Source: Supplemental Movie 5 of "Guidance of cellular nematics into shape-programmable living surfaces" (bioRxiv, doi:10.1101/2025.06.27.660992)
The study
The authors grow monolayers of NIH-3T3 mouse fibroblasts, elongated cells that align with their neighbours (nematic order), on soft substrates of about 3 kPa. They measure the forces in these layers, detach them from the substrate and follow their shape.

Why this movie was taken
It is a mechanical test of an unpatterned monolayer after detachment. In these experiments contractility is lowered with Blebbistatin and the matrix is digested with collagenase; the sheet filmed is wrinkled. It is cut several times with a laser. Left panel: view coloured by height, scale 0 to 276 µm, with three orange lines, which are not explained but probably mark the cuts. Right panel: one confocal slice in grey, so only parts of the sheet crossing that plane appear bright. The stain is not stated for this movie; a similar sheet in the paper is membrane-stained. A clock in seconds is printed, reading 0 s in both the first and last frames seen, so the clip may loop; frame interval unknown. Scale bar 500 µm.

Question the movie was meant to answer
What is the mechanical state of the detached, wrinkled sheet, judged by how the tissue responds, if at all, to each cut?

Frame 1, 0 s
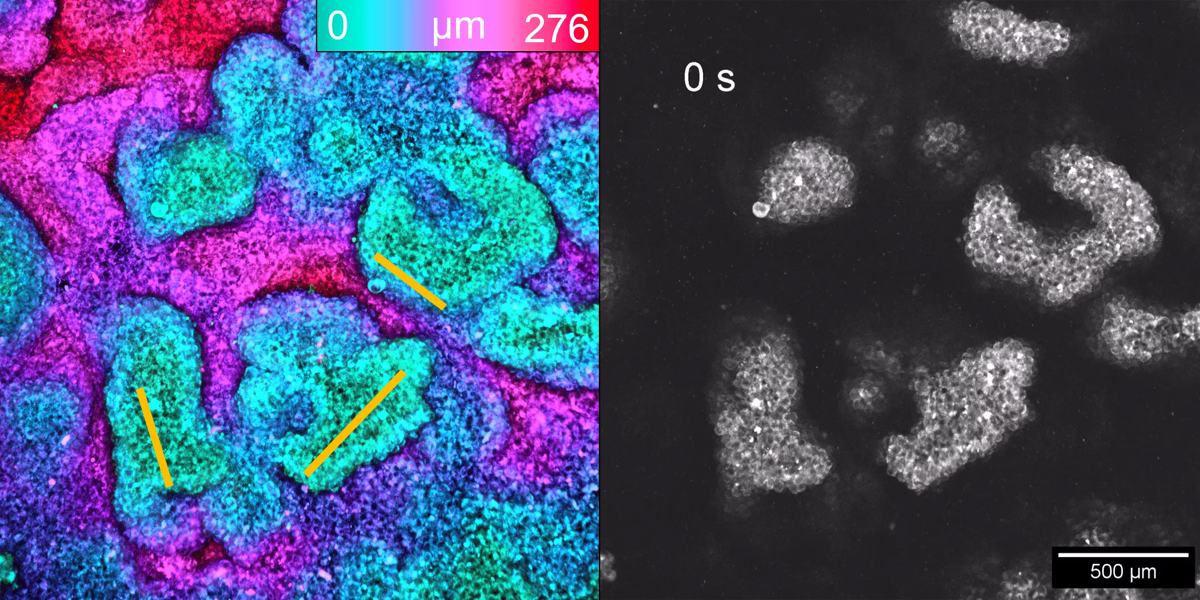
The system is a living sheet of NIH-3T3 fibroblasts, freed from its soft substrate. While attached, such cells lie elongated and aligned, and their actomyosin pulls on the substrate through adhesions and on neighbours through cell contacts and matrix. Detachment removes the anchorage that balances this pull, so a sheet can shrink or bend out of plane. Here blebbistatin should weaken myosin II and collagenase should remove collagen links, leaving mainly cell-cell adhesion, cortical stiffness and residual contractility to hold the tissue together.

The sheet is already strongly folded: its height varies over much of the 276 µm scale, and the confocal slice catches only separate patches, matching regions near the scale's zero end. The dark areas between them are therefore mostly tissue at other heights, not holes. Within patches, cells remain packed in contact, with bright outlines and dark interiors, and look rounded rather than elongated, probably because they have lost the adhesions that kept them spread.

Laser cuts, probably along the three marked lines, will test stored stress. Tension should pull the edges apart; in-plane compression should push them together or make them overlap; a relaxed sheet should barely move. No cut is visible yet, and wrinkles alone cannot show whether compression persists or buckling has already relieved it.

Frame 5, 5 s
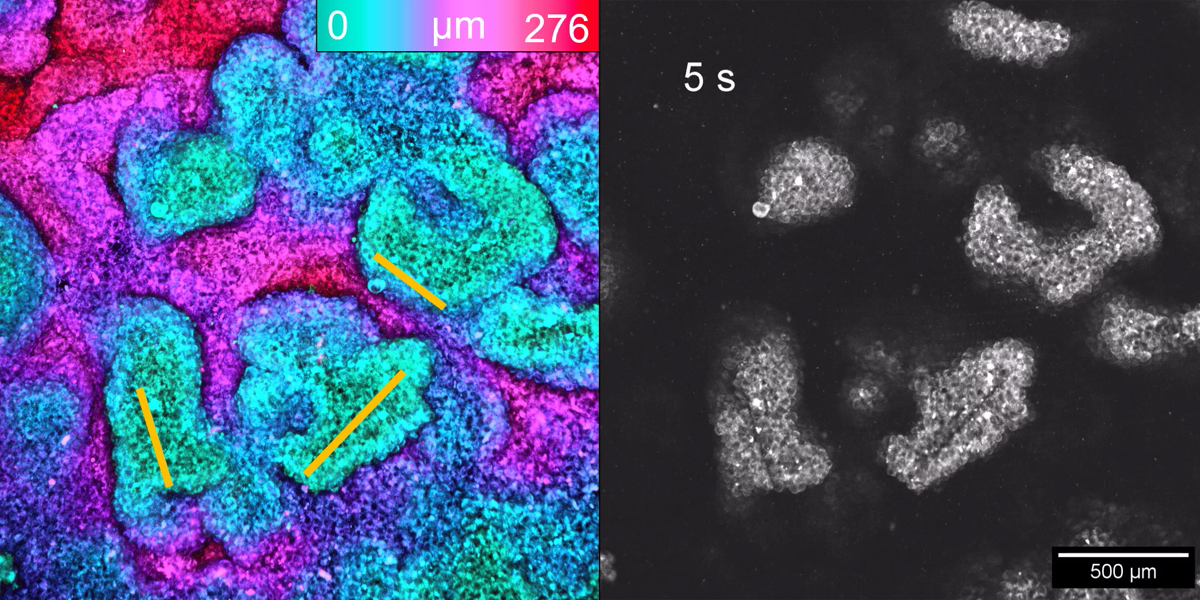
The laser has begun to cut the sheet, and the tissue has not yet responded mechanically. Between 3 s and 5 s a narrow dark seam, less than a cell wide, appears in each of the two lower folds. The seams follow two of the drawn lines, so those lines do mark cuts. Faint bright specks, probably laser light reaching the detector, lie on and around the right-hand cut and along the third line, in the curved upper fold, where no clear seam shows yet.

The cells flanking the lower seams stay in place and the folds keep their outlines. Under strong tension, fully severed edges should already part: in an attached, patterned layer of these cells, from another movie of the study, a visible gap had opened within about a second of cutting. Here, however, the laser is still working and the seams are shallow in brightness. Too weak a laser only bleaches the stain without rupturing the cytoskeleton [PMC10366990], so bleaching or a partial cut could give the same picture. Low tension is possible but not yet tested.

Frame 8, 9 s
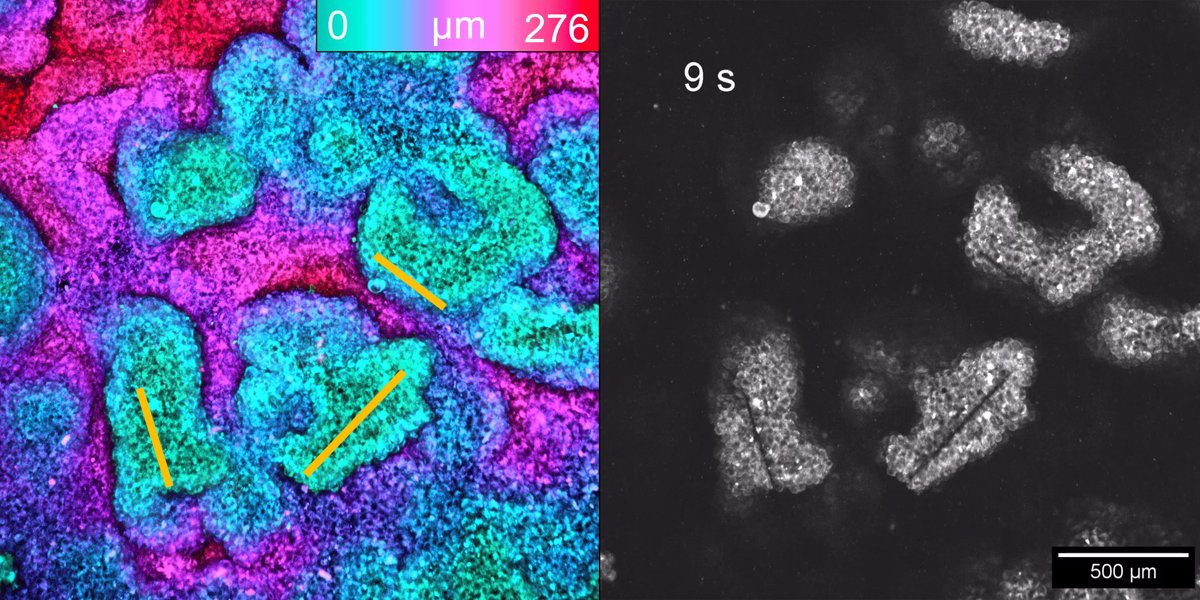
The laser is still cutting: between 5 s and 9 s the seams in both lower folds darken steadily into sharp, nearly continuous lines, while the tissue beside them hardly moves. Brief rows of laser specks cross the upper fold and the left-hand fold at 7 s, and only the left-hand fold by 9 s, so the beam seems to work through the folds in turn. Repeated hits, each destroying or bleaching more of the cells in the path, explain the darkening better than recoil, which would move the flanking cells apart. A fainter seam now also shows along the third line, near the margin of the curved upper fold.

The lower seams are about 15 to 20 µm across, less than a cell wide, so loss of signal in the beam's path can account for all of the missing material. The edges neither gape nor close, and fold outlines hold in cut and uncut folds alike. With the laser firing through most of this interval, the stillness may mean low stress or simply an unfinished cut. Bleaching could also deepen the seams, and one slice cannot show their depth.

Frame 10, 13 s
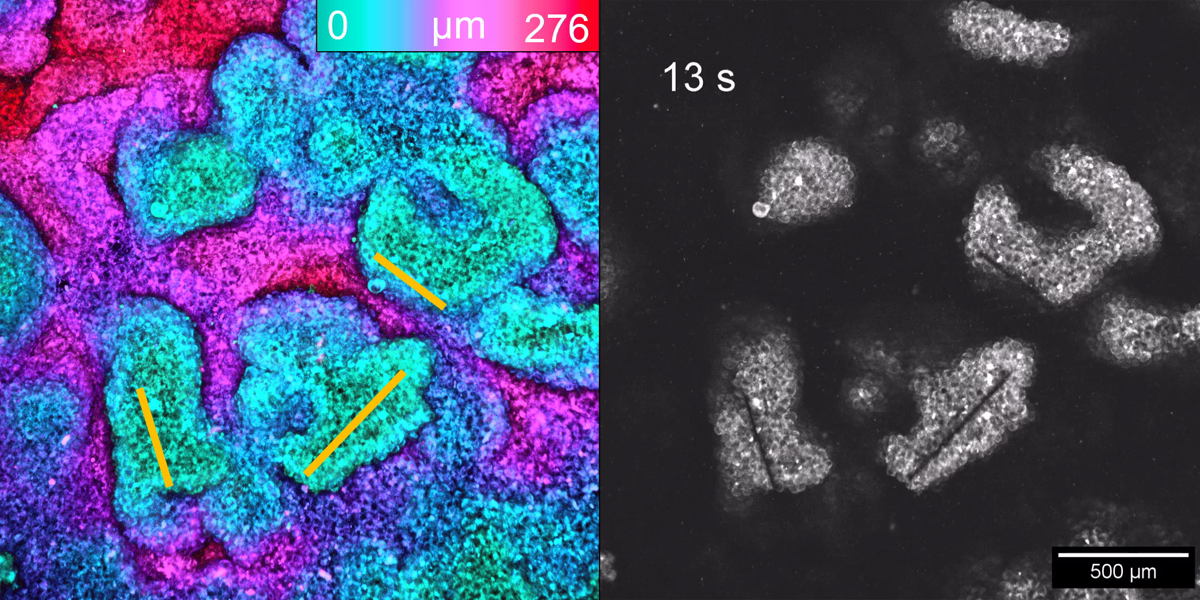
The laser pauses and then starts a second round, and the tissue beside the cuts is still almost motionless. No laser specks show at 11 s; by 13 s they return over the curved upper fold and the right-hand lower fold. Meanwhile the seams in both lower folds go on darkening and widen slightly, from about 15 to 20 µm to just over 20 µm, still less than a cell. In the upper fold, the third seam sharpens into a thin line.

Flanking cells have shifted by less than about 1 µm, so most of this widening is further loss of cell material or stain at the seam edges rather than recoil. The three cuts run in different directions through separate folds, so the shared lack of opening argues against strong tension along any one axis, provided the cuts go through. The need for a second round suggests that the first may not have severed the sheet. The cut folds stay in the slice with unchanged outlines, with no sign that stored bending has sprung free.

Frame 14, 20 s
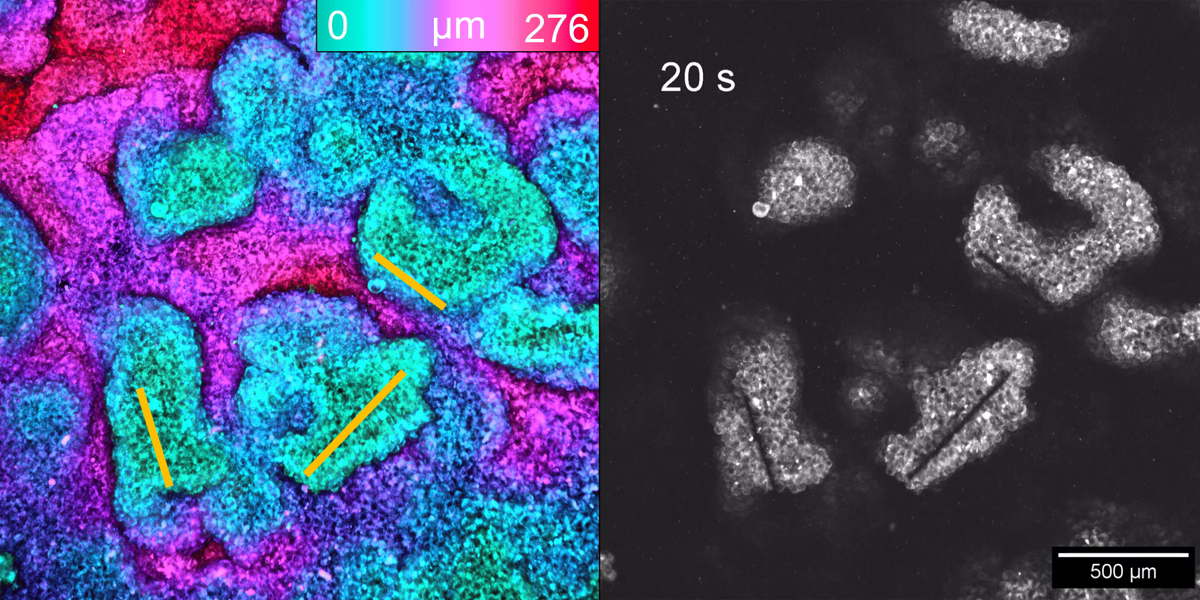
The right-hand fold begins to yield: between 13 and 20 s its inner half, facing the hollow between the two lower folds, slides away from the cut by about 3 µm. The outer half follows in the same direction by about 1.5 µm, so the severed edges separate by only one or two micrometres. The motion is small beside a cell of roughly 30 µm, but it spreads deep into the inner half, so tissue well away from the beam is moving.

This starts as the second laser round, with specks over the cuts at 13 to 17 s, passes over the sheet, probably because that round finally weakens or severs tissue the first had only bleached or partly cut. The seam there widens to nearly 30 µm, mostly by loss of material at its edges. The left-hand seam also broadens, yet cells on its two sides do not separate. In the upper fold, the narrow outer strip and the tissue inside the cut both shift slightly the same way.

Slow sliding without a snap suggests weak stress resisted by viscous tissue and fluid. The uncut dome moves by less than 1 µm, so stage drift cannot explain it.

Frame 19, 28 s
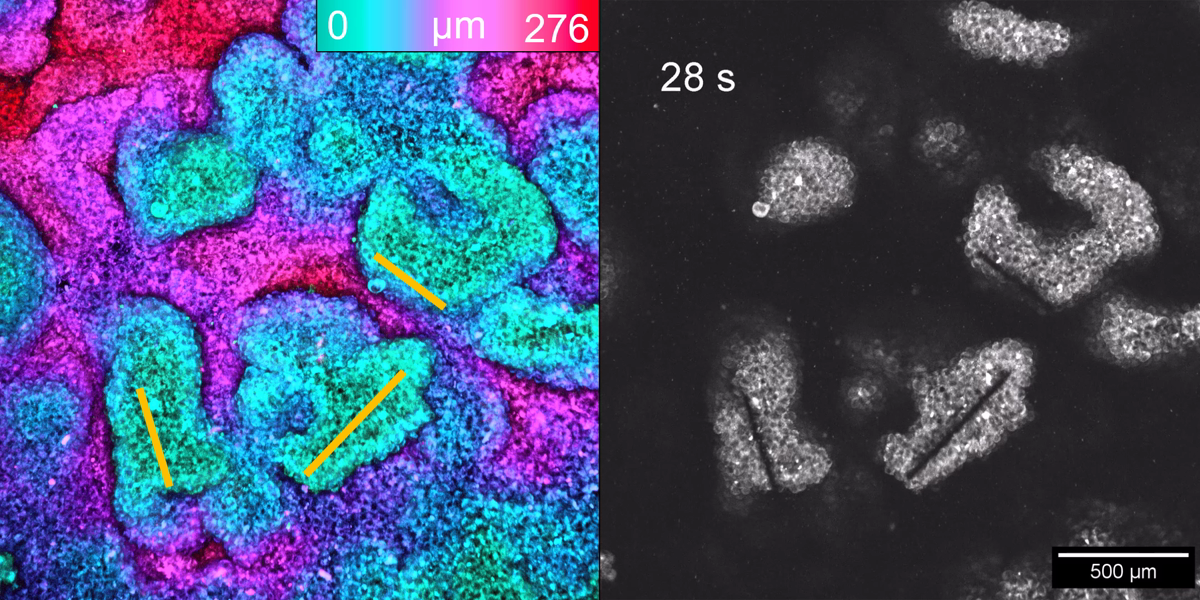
The laser makes a third round, and the cut folds keep opening slowly. Specks lie over the right-hand fold at 22 s, over that fold and the upper one at 24 s, over the upper and left-hand folds at 26 s, and over the left-hand fold at 28 s. They form evenly spaced arcs that also cross dark areas without tissue, so they are probably laser light picked up during scanning rather than debris or bubbles. They date the hits but do not prove that cells were destroyed.

Between 20 and 28 s the inner half of the right-hand fold slides about 5 µm further from the cut, to about 9 µm in all. The outer half moves the same way but half as far, leaving the edges about 5 µm further apart than before cutting. The upper fold's outer strip also begins to swing outward, most at its middle, while its end stays tethered. In the left-hand fold, by contrast, the seam broadens without its flanks parting.

The sheet therefore seems to hold a little tension or bending that relaxes slowly and differs between folds. Because the laser is still firing, some of the motion could be laser-driven.

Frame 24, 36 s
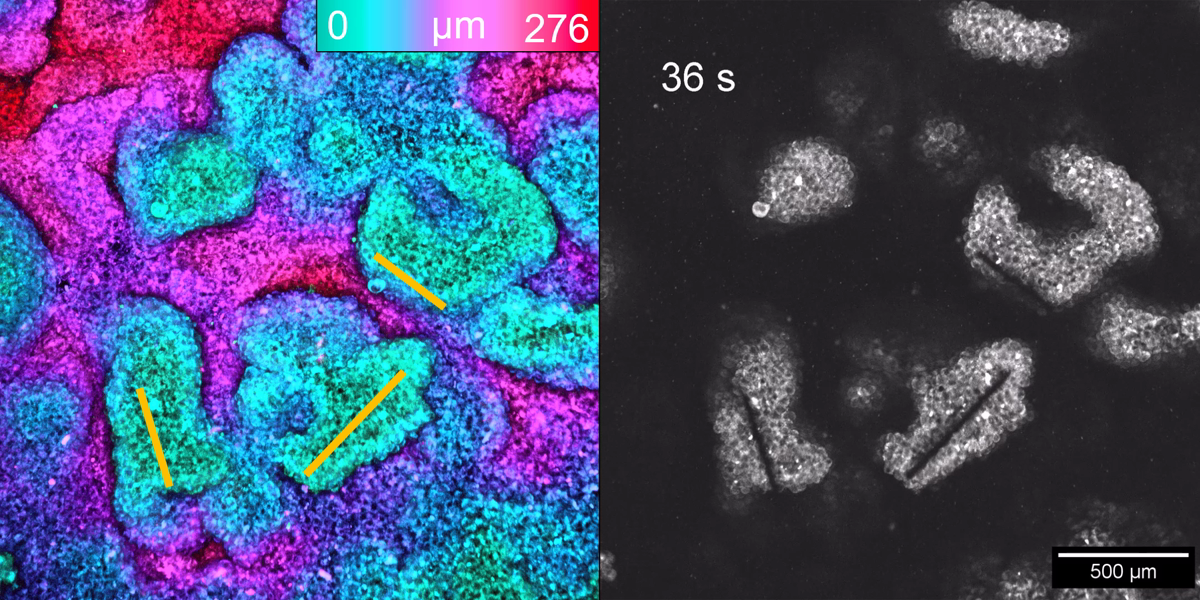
The folds go on opening after the laser stops. No laser specks appear from 30 s onward, yet between 28 and 36 s the inner half of the right-hand fold slides another 4 to 5 µm from its cut and the outer half follows by about 2.5 µm, so the edges part by roughly 2 µm more. Motion that outlasts the beam by seconds cannot be ablation or bleaching alone. It points to weak residual stress relaxing against viscous resistance, although slow settling of cut tissue in three dimensions is also possible.

The upper fold shows the same behaviour: the middle of its narrow outer strip swings outward by about 4 µm, roughly twice as far as the tissue inside the cut moves in the same direction. The left-hand fold does not join in: its seam is nearly steady and its two sides keep their separation. Stored stress is thus small and uneven. A strongly tensed elastic sheet should have opened faster, and a strongly compressed one should have closed.

The uncut dome barely moves, and its rounded cells keep their positions and contacts.

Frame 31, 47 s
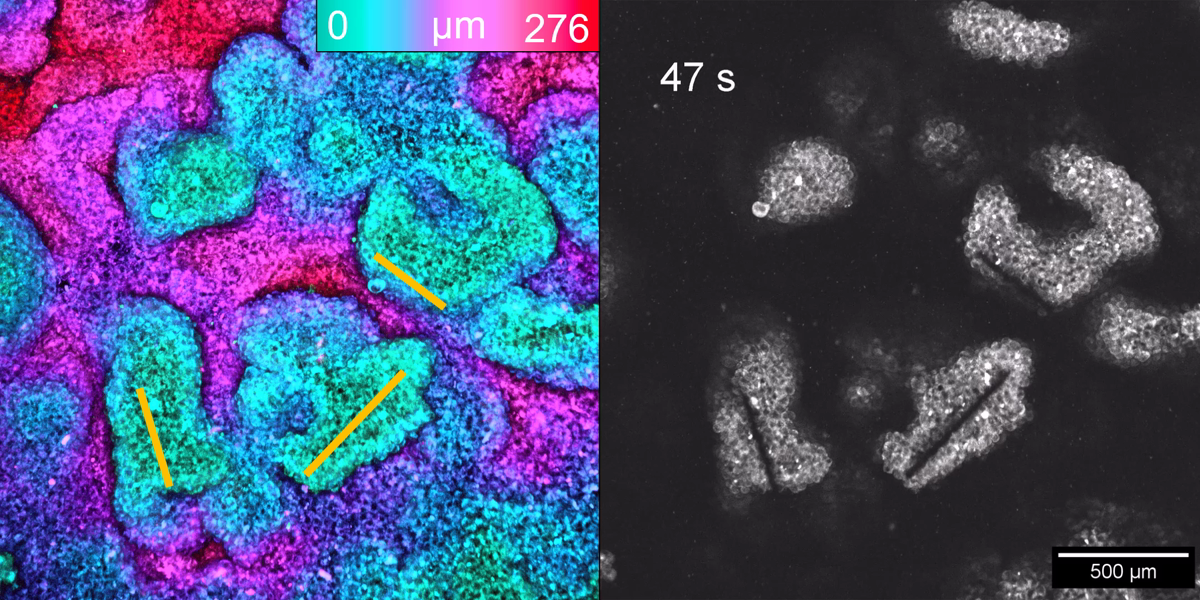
The slow opening continues but is losing speed. Between 36 and 47 s the inner half of the right-hand fold slides another 4 to 5 µm and the outer half about 3 µm in the same direction, so the edges separate by only 1 to 2 µm more. The middle of the upper fold's outer strip swings out by a few micrometres. The left-hand cut keeps its width with no parting of its flanks, and the uncut dome is still. Relaxation that slows over tens of seconds, now about 19 s after the last sign of the laser, is what a viscoelastic tissue with little stored stress would show.

The cuts are a fairly sensitive test because each is about 400 to 600 µm long, many cell diameters. In a simple flat elastic sheet, opening grows with cut length and stored strain. A separation of 8 to 9 µm across the longest cut would mean a stretch of only about 1%, if the cut is full depth. Probably little stretch remains, as expected with weakened actomyosin and digested collagen. Folded tissue is not a flat sheet, and partial-depth cutting would lead this estimate to miss stress.

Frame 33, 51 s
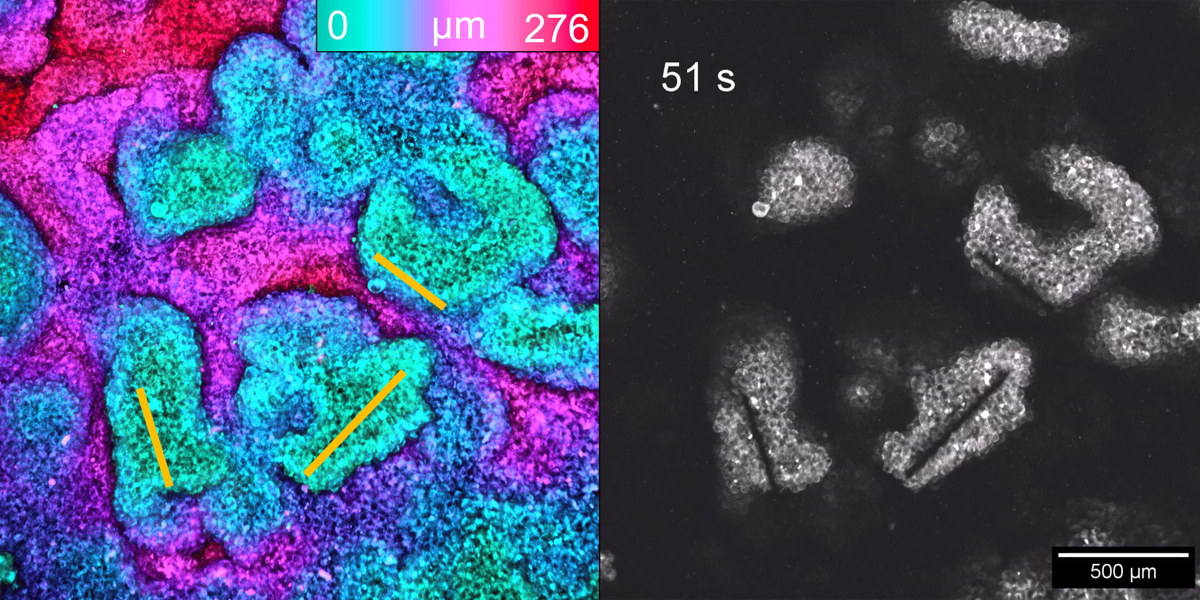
The sheet is close to rest but still creeping. Between 47 and 51 s the inner half of the right-hand fold moves another 1 to 2 µm, the edges of its cut separate by well under a micrometre, and the upper fold's outer strip continues its slight outward swing. The left-hand cut and the uncut dome do not visibly change. The opening is decaying rather than finished, so relaxation over minutes remains possible.

What this small response cannot tell us is why stress is low. Blebbistatin and collagenase may have removed the active pull and the matrix that carried it, or the sheet may have relieved its compression by buckling before the cuts were made. Cell contacts probably also rearranged as it folded, which would let the wrinkles persist with little stored elastic stress. Nor can one slice say whether the remaining motion is in-plane tension or a slow unbending of the cut folds. Separating these would need the same cuts in untreated or unwrinkled sheets, imaged in depth.

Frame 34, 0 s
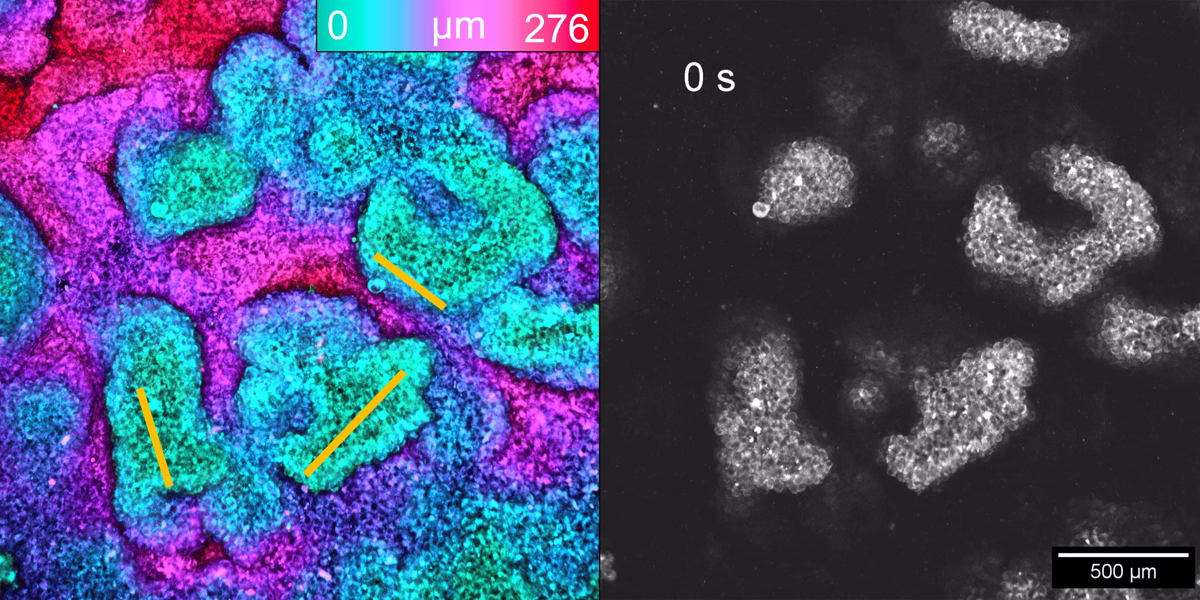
The tissue has not healed: the clock returns to 0 s and all three folds are intact again with the same cells as at the start, so the clip has looped. No repair could refill the seams at once with the original cells.

The loop sets the uncut sheet beside its state at 51 s. Cells in the cuts' path, including a bright clump in the left-hand fold, are missing by 51 s, so removal or bleaching accounts for most of each seam. The rest is real displacement. By 51 s the inner half of the right-hand fold had shifted about 20 µm, less than a cell, and the outer half about 10 µm in the same direction, leaving the edges roughly 9 µm further apart. The strip outside the third cut had bowed outward by up to about 17 µm, again roughly 9 µm more than the tissue inside it. The flanks of the left-hand cut had not separated measurably, and the uncut dome had moved less than about 1 µm.

Over this minute the severed sheet therefore shows a weak, slow and uneven opening rather than none. Its wrinkles persist with little sustained tension. Partial-depth cuts and slower relaxation remain untested.

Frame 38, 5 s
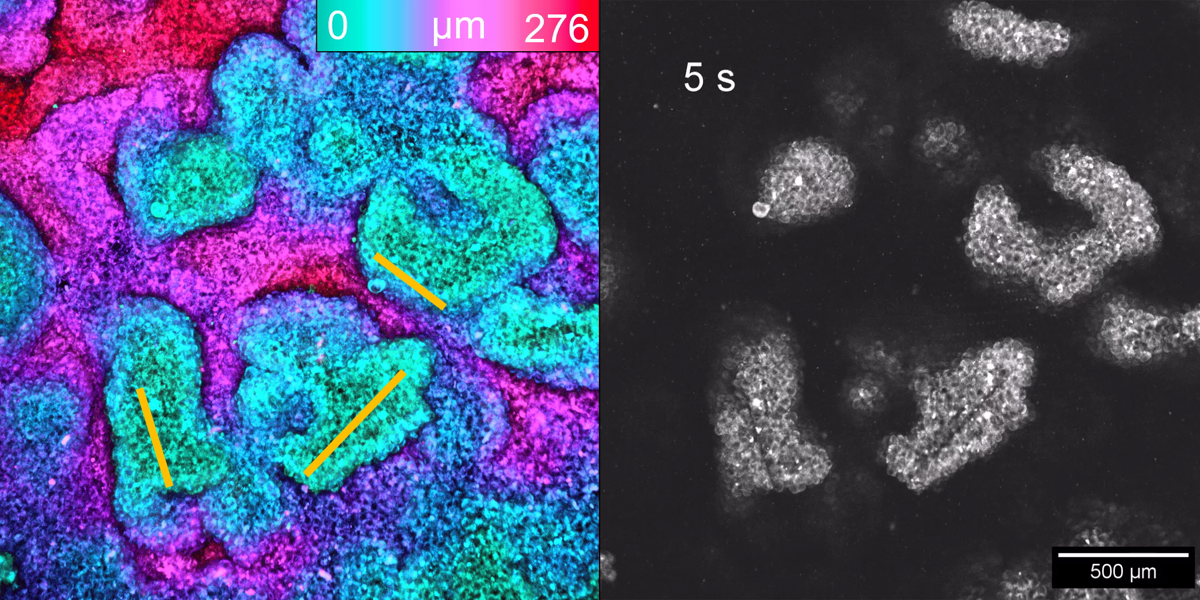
The movie is replaying the first cuts, so this is the same sheet and the same experiment, not a second test of its mechanics. By 5 s the laser has again begun to remove or bleach cells in both lower folds, and the dark seams remain about a cell wide or less. In the right-hand fold the seam is beaded rather than continuous, as expected if the laser destroys cells point by point and has not yet severed the sheet. The bright clump on the left-hand cut also looks trimmed, with no displacement of its neighbours, which suggests local loss of material rather than edges pulling apart.

Faint specks near the third line, at the upper fold's margin, mean the laser is probably already firing there, before any clear seam forms. These seconds therefore say more about ablation than recoil; the mechanical evidence rests on the slow opening after the later laser rounds, described in the first run.

